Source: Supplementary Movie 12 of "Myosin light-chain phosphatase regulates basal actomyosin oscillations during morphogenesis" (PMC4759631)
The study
The authors film living Drosophila egg chambers in culture, combined with mathematical modelling, to ask how the balance between myosin kinases and phosphatase affects actin and myosin at the basal side of the follicle cells, the epithelium surrounding the germline.

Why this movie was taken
It is a perturbation experiment used to test the authors' model. It shows a stage 6 (S6) egg chamber whose follicle cells express ctMLCK, a constitutive form of myosin light-chain kinase, an enzyme that phosphorylates and so activates myosin. Red is Sqh-mCherry, the tagged regulatory light chain of non-muscle myosin-II; brighter red means more myosin. Focus is on the basal surface. Single panel, red channel only; no control is described in this movie. The methods for live imaging give confocal stacks of 11-12 slices (0.42 µm apart), shown as maximal projections for quantification, one frame every 30 s; no clock or scale bar is visible in the frames supplied.

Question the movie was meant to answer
How does basal myosin behave over time in S6 follicle cells when the kinase is constitutively active?

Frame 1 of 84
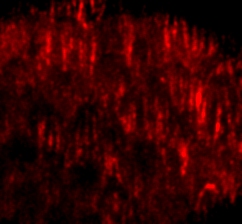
The follicle cells form a one-layered epithelium around the germline, and their basal surfaces, which face the basement membrane, carry parallel actin bundles. Non-muscle myosin-II assembles on those bundles and pulls once its regulatory light chain, Sqh, is phosphorylated; kinases such as MLCK and Rok add the phosphate, and myosin phosphatase removes it. In other work, these bundles lie across the egg chamber's long axis, the epithelium migrates around that axis at about this stage, and strong basal myosin pulses are best known from stages 9 to 10. Here constitutive MLCK should push the balance toward phosphorylation, testing whether basal myosin at stage 6 then stays high, pulses or reorganises.

At the start, myosin is already assembled at the basal cortex, but unevenly. Sqh-mCherry is concentrated in short, roughly parallel bars, as expected for myosin loaded along actin bundles, while neighbouring areas hold only diffuse or punctate signal. Constitutive kinase has therefore not produced uniformly high myosin. The patchiness could mean that cells are caught at different phases of assembly and disassembly, that they express different amounts of kinase, or that the curved surface partly leaves the focal range. One frame cannot separate these; following single patches over time could.

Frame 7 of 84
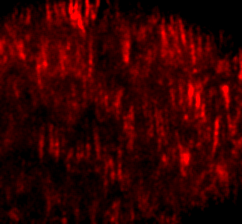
Over about three minutes, the follicle cells redistribute basal myosin locally while most existing bundles stay loaded. Near the tapered end of the visible epithelium, Sqh-mCherry builds up on a bundle that was barely marked at first, becoming a strong bar over the last few frames, while a curved accumulation nearby loses its shape and fades within about a minute. Between them, an elongated patch shortens into a compact block, which could reflect contraction, or loss of myosin at one end with recruitment at the other. The adjacent long bar instead spreads its signal more evenly along its length.

Gain and loss at neighbouring sites, without a tissue-wide rise or fall, favour asynchronous myosin assembly as part of the initial patchiness. Constitutive kinase has evidently not frozen myosin in place; phosphatase and filament turnover probably still act. No full pulse has been seen yet, and small focus shifts on this curved surface could contribute.

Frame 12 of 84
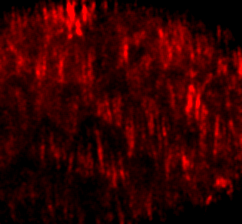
Single bundles gain and lose myosin within one to two minutes, out of step with their neighbours. Near the tapered end, a short, heavily loaded bar loses most of its Sqh-mCherry within about a minute, while the paired bars beside it stay strong throughout. The compact block noted earlier holds for about 90 seconds, then narrows and dims, so its compaction was not a lasting state. In the central epithelium, a faint bundle steadily loads myosin into a long, distinct bar as a cluster beside it weakens.

Disassembly next to persistent bars argues against a tissue-wide loss of focus or bleaching, although the chamber tilts slightly as the interval begins, brightening the lateral margin and dimming the opposite one, so focus may have hastened the loss of the short bar. Constitutive kinase probably promotes filament assembly, while phosphatase or turnover still clears myosin locally; differences in kinase level could explain why some bars persist. Repeated pulsing remains unproven. Some central bundles also slide slightly along their own axis, which fits collective migration, although drift could contribute.

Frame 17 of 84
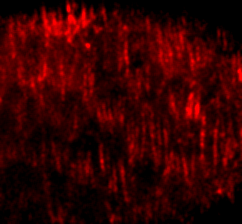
Myosin is being spread across more bundles in some cells while it leaves heavily loaded sites in others. In the central epithelium, a faint, uneven patch of Sqh-mCherry resolves over about 90 seconds into a row of thin parallel bars, none as strong as the persistent pair nearby. These bars probably reflect myosin loading onto several neighbouring bundles of the same cell or of adjoining cells, since membranes are unlabelled. At the lateral margin, two heavy bars weaken as signal rises over the bundles beside them, producing a broader patch, though the steep curvature there makes focus a possible contributor. Near the tapered end, a marginal clump disperses within about a minute.

The persistent pair stays loaded but becomes shorter, which could mean contraction or loss from one end. Its durability beside such rapid turnover still fits local differences in kinase or phosphatase activity, with constitutive kinase failing to synchronise the tissue. No bundle has yet shown a clear repeated pulse.

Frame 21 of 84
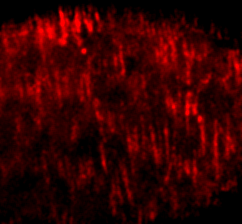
Even the most durable myosin assemblies turn over. The paired bars near the tapered end stay strongly loaded for about 90 seconds, then lose Sqh-mCherry and break into smaller segments over the last frame or so. Their persistence therefore need not mean permanently locked activation, although one late drop is not a pulse. A compact focus forms beside them at the end of a neighbouring long bar, while another long bar farther toward the tapered end strengthens; whether myosin moved between bundles or exchanged through the cytoplasm cannot be told.

In the central epithelium, the row of thin bars becomes uneven as one or two gain signal and others fade, so loading probably becomes concentrated on fewer bundles. At the lateral margin, the broad patch resolves into separate heavy bars, consistent with myosin redistribution, though the edge also shifts and focus could contribute. Just ahead of their inner ends, a round, intense focus stays detached throughout the interval and moves inward with them, so myosin can also collect stably at one point. Assembly remains local and asynchronous despite constitutive kinase.

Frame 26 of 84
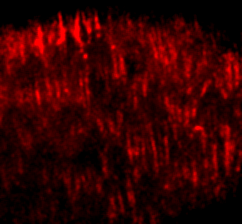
Follicle cells keep reassigning myosin among neighbouring bundles, and the fate of the paired bars near the tapered end shows how. After breaking up, they do not simply empty: over about two minutes their Sqh-mCherry is replaced by a row of weaker, closely spaced bars. The adjacent focus becomes a short hook, while the long bar attached to it fades. Closer to the tip, one long bar weakens as its neighbour loads into a heavy bar. This resembles local exchange through a shared pool, though independent turnover would look similar.

The opposite change, concentration, occurs at the lateral margin, where a broad patch narrows into one thick bar beside two persistently heavy ones. One heavy bar extends toward the round focus ahead of it and meets it through a thin neck, so the focus probably belongs to that bundle's inner end. In the neighbouring row, diffuse signal sharpens into thin bars, one strengthening during the last minute. These bundles keep their orientation, so constitutive kinase changes loading without visibly disrupting alignment. The epithelium and its edge shift together along the bundle axis, so drift may contribute to the apparent migration.

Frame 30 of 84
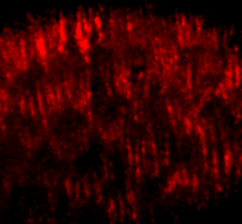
Myosin returns to a bundle it had recently left, the nearest thing so far to a repeated local cycle. Near the tapered end, the hook-shaped focus persists for about a minute, then disperses as Sqh-mCherry reloads along the attached bundle, restoring a long bar. Myosin may spread from the focus or be recruited afresh. One return does not establish a rhythm. The neighbouring row of weak bars dims over most of its width, leaving a few short, stronger ones, while the heavy bar closer to the tip shortens into a compact block.

Assembly can also rise across a whole group of bundles: between these cells and the opposite margin, a lone bar and spot become a broad, arched patch within about a minute, possibly one cell's basal surface. Meanwhile a pair of central bars blurs into a diffuse patch. The heavy lateral bars stay loaded, but the round focus ahead of them, present for about six minutes, breaks into smaller spots and is gone by the end. Constitutive kinase thus still permits fast, asynchronous turnover, with durable myosin mainly at the margin, where curvature may exaggerate intensity.

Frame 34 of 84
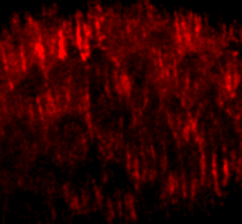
A cluster of bundles in the central epithelium goes through a nearly complete cycle of myosin assembly and loss, the clearest pulse-like event so far. The diffuse patch left by the blurred pair of bars condenses over about a minute into a compact, intense Sqh-mCherry focus, then weakens over the next minute while heavy lateral bars stay loaded. Contraction could gather myosin there and phosphatase could then help clear it, but one cycle is not a rhythm.

Toward the tapered end, an oblique strand fades as a focus forms where it met other bundles; inward pulling or separate turnover could explain this. The compact block nearer the tip regains a slender bar shape, so its compaction was reversible. The arched patch proves brief, dimming within about a minute and leaving separate bars, while another group at the lateral margin loads into a parallel array. Constitutive kinase thus still permits local, unsynchronised rises and falls.

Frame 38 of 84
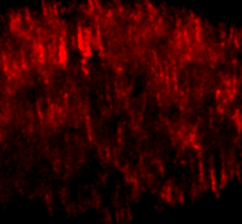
Myosin clearance completes the central pulse-like event: the compact Sqh-mCherry focus dims steadily and is almost gone within about 90 seconds, with no reloading yet. Nearby, by contrast, a loosely marked region resolves into a row of thin parallel bars, so assembly and loss remain local and out of step.

Even the heavily loaded lateral margin is turning over. One thick block weakens into a diffuse patch over two minutes, while the bar beside it stays intense and ends up shorter. The next bar pair fills in between, and a small focus appears just beyond its inner end, then joins it through a thin chain, the second focus to form at this tip. The tissue is moving inward, so the focus lies ahead of the bundle rather than trailing it. Myosin could be assembling in front, as when normal stage 7 stress fibres grow at their leading ends (PMC8610420), or pinching off from the tip. Differences in net phosphorylation probably explain the opposite fates of neighbouring bars.

Toward the tapered end, the junction focus persists and one neighbouring bar weakens while another stays loaded. Several bundles near the opposite margin fade together, where a focus change is a plausible alternative.

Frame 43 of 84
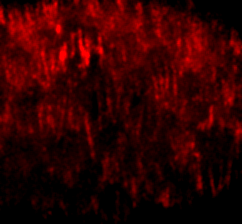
Myosin at the heavily loaded lateral margin is becoming concentrated into shorter assemblies while its extensions are cleared. The small inner focus and its chain disappear within about a minute, so they were transient, and the adjoining bars end up joined in a compact oblique mass. The neighbouring long-lived bar also shortens. Contraction could gather Sqh-mCherry this way, but so could loss from the bundle ends. The already weakened block beside them gives way to thin bars extending inward, while a new focus forms farther out and persists for about a minute.

Elsewhere myosin is still loading. The central row of thin bars strengthens together for about a minute before easing slightly, and a single bundle extends its signal into a long, unbroken bar. Toward the tapered end, a broad patch reorganises into a brief arc and then one bar with a short foot, as the junction focus beyond it weakens. Even with constitutive kinase, neighbouring bundles thus remain unsynchronised, and the durable marginal assemblies keep remodelling.

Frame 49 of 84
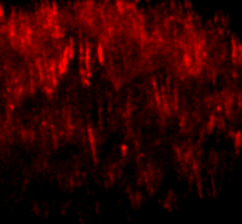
The follicle cells at the lateral margin reverse the compaction seen earlier, spreading myosin back along their bundles. Over about a minute the oblique mass opens into two slender parallel bars and a small Sqh-mCherry focus separates at its inner end, later stretching into a thin chain. The neighbouring long-lived block also lengthens, and an array of thin bars strengthens beside it. Compaction therefore did not permanently collapse the bundles; relaxation, or loss from the mass with recruitment along the bundles, could explain the change. The next bar toward the tapered end instead thickens, so release is not shared across the group, while the outer focus blurs and fades.

Centrally, a faint strand shortens and brightens into an intense focus within about a minute, beyond a long bar that weakens briefly and then recovers. The focus also advances along the bundle axis about twice as fast as that bar, so myosin is probably being drawn together or carried along a bundle as well as recruited. Toward the tapered end, the bar with a foot loses its shape as a point-like focus appears nearby and quickly dims. Myosin thus still assembles, moves and disassembles locally under constitutive kinase, without a common rhythm.

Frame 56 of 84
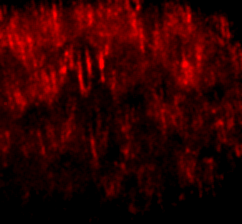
Myosin is leaving some of the most heavily loaded sites while neighbouring bundles gain it. In the central epithelium, the intense Sqh-mCherry focus holds for about a minute while sliding on along the bundle axis, three to four times as fast as the long bar beside it, then is nearly gone within the next minute. This is a second brief rise and fall, but of a travelling cluster. Myosin may be gathering toward one end of a bundle before it disassembles; because the cluster moves through the tissue, its passage is not evidence that one site pulses. The nearby row of thin bars blurs into a diffuse patch over the same period, while the long bar persists but weakens.

At the lateral margin, the long-lived oblique block breaks into separate foci, so its durability also had a limit, and the array beside it loses definition. The two bars released from compaction stay loaded: one thickens first, then the other strengthens, and their inner ends become linked by a faint bridge. The next bar toward the tapered end lengthens. Myosin could be exchanged locally or recruited independently; either way, constitutive kinase has not prevented disassembly.

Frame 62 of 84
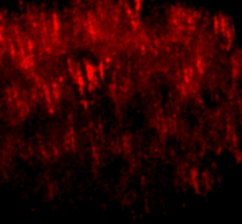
Myosin becomes concentrated onto one bundle of the persistent group while its connections break up. Of the two bars linked by a bridge, one thickens steadily over about two minutes, and in the last minute its Sqh-mCherry broadens into a wedge reaching toward the next bar on its tapered-end side, which thins. The bridge briefly forms small foci, then fragments. Contraction drawing neighbouring bundles together, or recruitment between them, would fit. The broken oblique block beside them reorganises into a thin bar, so fragmentation did not end loading there.

Elsewhere a diffuse row sharpens into a pair of converging bars, and near the tapered end a parallel array strengthens at the edge as a broad focus farther in weakens. The central long bar fades. Many bundles shift the same way along their axis while the tissue outline barely moves, which favours collective migration over simple drift. This group now lies well inside the edge, so curvature alone is unlikely to explain its high myosin.

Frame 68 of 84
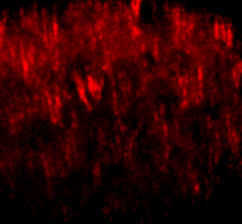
The follicle cells keep myosin high in the persistent group but shift it between bundles. The bar beside the wedge thickens within about a minute, so concentration on one bundle was short-lived. A small Sqh-mCherry focus at its end then becomes continuous with it, leaving a long oblique bar, while the wedge merges with the thin bar on its tapered-end side. That merger supports neighbouring bundles being drawn together, although recruitment into the gap remains possible.

Nearby, a fan of weak bars condenses into a focus over about a minute, then resolves into one slender bar. In the converging pair, one bundle loads into a long bar and weakens within the next minute as its partner strengthens, again without synchrony. Near the tapered end, the edge array stays loaded, while an isolated bar at the opposite margin shrinks to a dim spot.

The persistent group keeps moving inward along the bundle axis while the outline stays nearly fixed, further supporting migration. Constitutive kinase thus sustains a loaded region whose individual bundles still remodel.

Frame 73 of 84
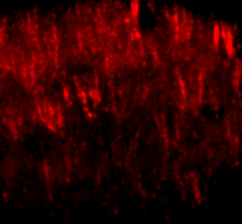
Myosin in the persistent group is now coming apart as neighbouring bundles load. The wedge loses Sqh-mCherry steadily and rounds into a smaller patch, while the long oblique bar stays continuous for about two minutes, then breaks into a chain of foci with one at its inner end. Just beside it, a faint speck grows into a short, heavily loaded bar. The wedge's merger was thus temporary, and this loaded region keeps replacing its parts.

The nearby converging pair broadens into a wider array, possibly across one cell's basal surface. Its inner edge flares within about 30 seconds and partly subsides in the next, a faster rise than most seen so far, though brief focus change could add to it.

At the opposite margin, the bundle reduced to a dim spot reloads into a long bar within about a minute, another return without a proven rhythm. Toward the tapered end, the edge array concentrates into two thick bars, and a diffuse patch resolves into two slender ones. Constitutive kinase still leaves assembly reversible and unsynchronised.

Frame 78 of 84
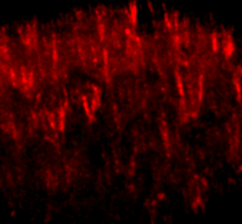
Neighbouring bundles are becoming linked at their inner ends as myosin reloads along them. In the persistent group, the broken chain of foci becomes a continuous bar again within about a minute, and the rounded patch lengthens beside it; by the last frame the two nearly meet in a V. Toward the tapered end, the two slender bars stay loaded while weak Sqh-mCherry bridges their inner ends. Contraction could draw bundle ends together, perhaps near shared adhesion sites, but new recruitment there would look similar.

Elsewhere assembly and loss stay out of step. The short bar beside the persistent group stretches into a thin strand and fades, while the wider array concentrates into one main bar. A diffuse pair nearby compacts within a minute, then reopens into parallel bars. The thick bars at the tapered edge weaken or shorten. At the opposite margin, the recently reloaded bar loses its long outline but not its myosin: it shortens and thickens, dips for about half a minute, then builds into a forked focus by the last frame. Myosin there is probably drawn together rather than cleared, though focus could contribute at this dim margin.

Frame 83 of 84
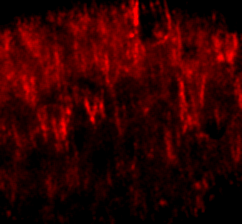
Neighbouring bundles in the persistent group now join at a common myosin-rich point. Sqh-mCherry first gathers at the inner end of the oblique bar, then its partner meets it there, closing the V at a bright focus that lasts about a minute. Contraction toward a shared anchor is plausible, but recruitment at the junction would look similar. Toward the tapered end, the inner ends of the two slender bars stay bridged while one bar lengthens its signal and the other weakens.

Loading also spreads again: the wider array's main bar thickens for about a minute, then its neighbours fill in as a row of bars under a faint arch, so concentration there was brief. At the tapered edge, two bars blur and re-form as a cup-shaped cluster. The forked focus at the opposite margin fades over about two and a half minutes, a second loss at that site after its earlier dimming and reloading, although focus could contribute. Diffuse signal rises somewhat along the lateral margin, where focus may also contribute. Over the whole movie, constitutive kinase accompanies persistent but locally reversible myosin assembly, without tissue-wide synchrony; without a control in this movie, its specific effect cannot be judged from it.

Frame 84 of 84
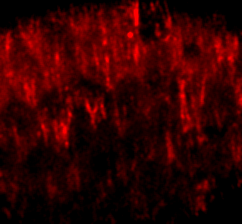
The follicle cells keep the junction of the V linked, but myosin no longer peaks there. Over this last half-minute, the focus at the inner tip loses Sqh-mCherry while both arms stay connected, now running into a short, dimmer stem to make a Y. The linkage has therefore outlasted the peak at the tip. This could mean that the two bundles are being zipped together along a shared segment, or simply that myosin is redistributing along it as the focus disassembles.

In the wider array, the faint arch fades and signal gathers into a shorter, compact part of the main bar, while the cup-shaped cluster at the tapered edge weakens. The bridge between the two slender bars also thins, as the bars themselves remain. These are single-interval changes, close to ordinary flicker, so they show no new trend. The movie ends with myosin still assembled and still remodelling locally, with no common rhythm across the tissue.

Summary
Follicle cells pull on their basal actin bundles with myosin-II, whose assembly depends on kinases phosphorylating Sqh and phosphatase reversing it. Here constitutive MLCK should favour assembly, but bundles kept gaining and losing Sqh-mCherry, mostly within one to two minutes, over about 41.5 minutes.

Loading was patchy from the start. By 10 minutes even a durable pair of bars near the tapered end was breaking up. A central cluster condensed and cleared between about 12.5 and 18.5 minutes; a second focus, at about 22.5–26 minutes, slid along its bundle before vanishing. One persistent lateral group compacted by 21 minutes and reopened by 24. It stayed loaded as its bundles changed, repeatedly forming foci at its inner tip, until two arms joined in a V, then a Y, at 41–41.5 minutes. Bundles stayed broadly aligned while the whole epithelium moved along them. Signal rose toward the lateral side and fell toward the opposite one until about 25 minutes, then partly reversed, which suggests tilt or focus more than myosin regulation.

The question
Partly answered. Basal myosin in these S6 cells is neither uniformly high nor static. It stays assembled somewhere throughout, but individual bundles load, compact, spread and clear out of step. Frames 26–38 show the clearest local rise and fall; frames 65–83 show loss, return and second loss at one dim site. Followed with the moving tissue, cell-sized patches fluctuate by about 10–12%. Peaks lie about 6 minutes apart but vary widely, as random fluctuations would, so no regular period is shown; later in the movie, separate cells are essentially uncorrelated.

This movie has no control. In the paper's Supplementary Movie 1, stage 6 control cells carry mostly smooth, faint myosin that fluctuates about half as much, while neighbouring phosphatase (flw) mutant cells show bright, patchy, changing bars much like these. Constitutive kinase thus probably resembles phosphatase loss in making early basal myosin patchy and dynamic. That comparison uses another reporter (Sqh-GFP), and single egg chambers; membrane-labelled matched controls are needed.

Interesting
The whole epithelium, not just the persistent group, travels along the bundle axis by about 30% of the imaged field, while the outline shifts much less (frames 1, 43, 84). This probably reflects collective migration continuing despite constitutive kinase. I am fairly confident; labelled membranes and basement membrane, with speeds compared to control, would test it.

Foci recur at the inner, leading tip of the persistent group (frames 16–28, 36–39, 46, 65, 72–77, 79–83), and bundles converge there into Vs. In normal stage 7 cells, stress fibres grow at their fronts by adding adhesions and actomyosin segments (PMC8610420), so these tips could be growth points, or shared anchors where bundles zip together. Confidence is low; imaging actin, an adhesion marker and membranes together, then cutting one arm by laser, would test both.

Some assemblies last many minutes while neighbours clear in one or two. Cells may differ in kinase level, phosphatase activity or myosin exchange. The difference is clear, its cause is not; marking kinase-expressing clones beside wild-type cells, with photobleaching recovery and a phospho-Sqh stain, would separate these.

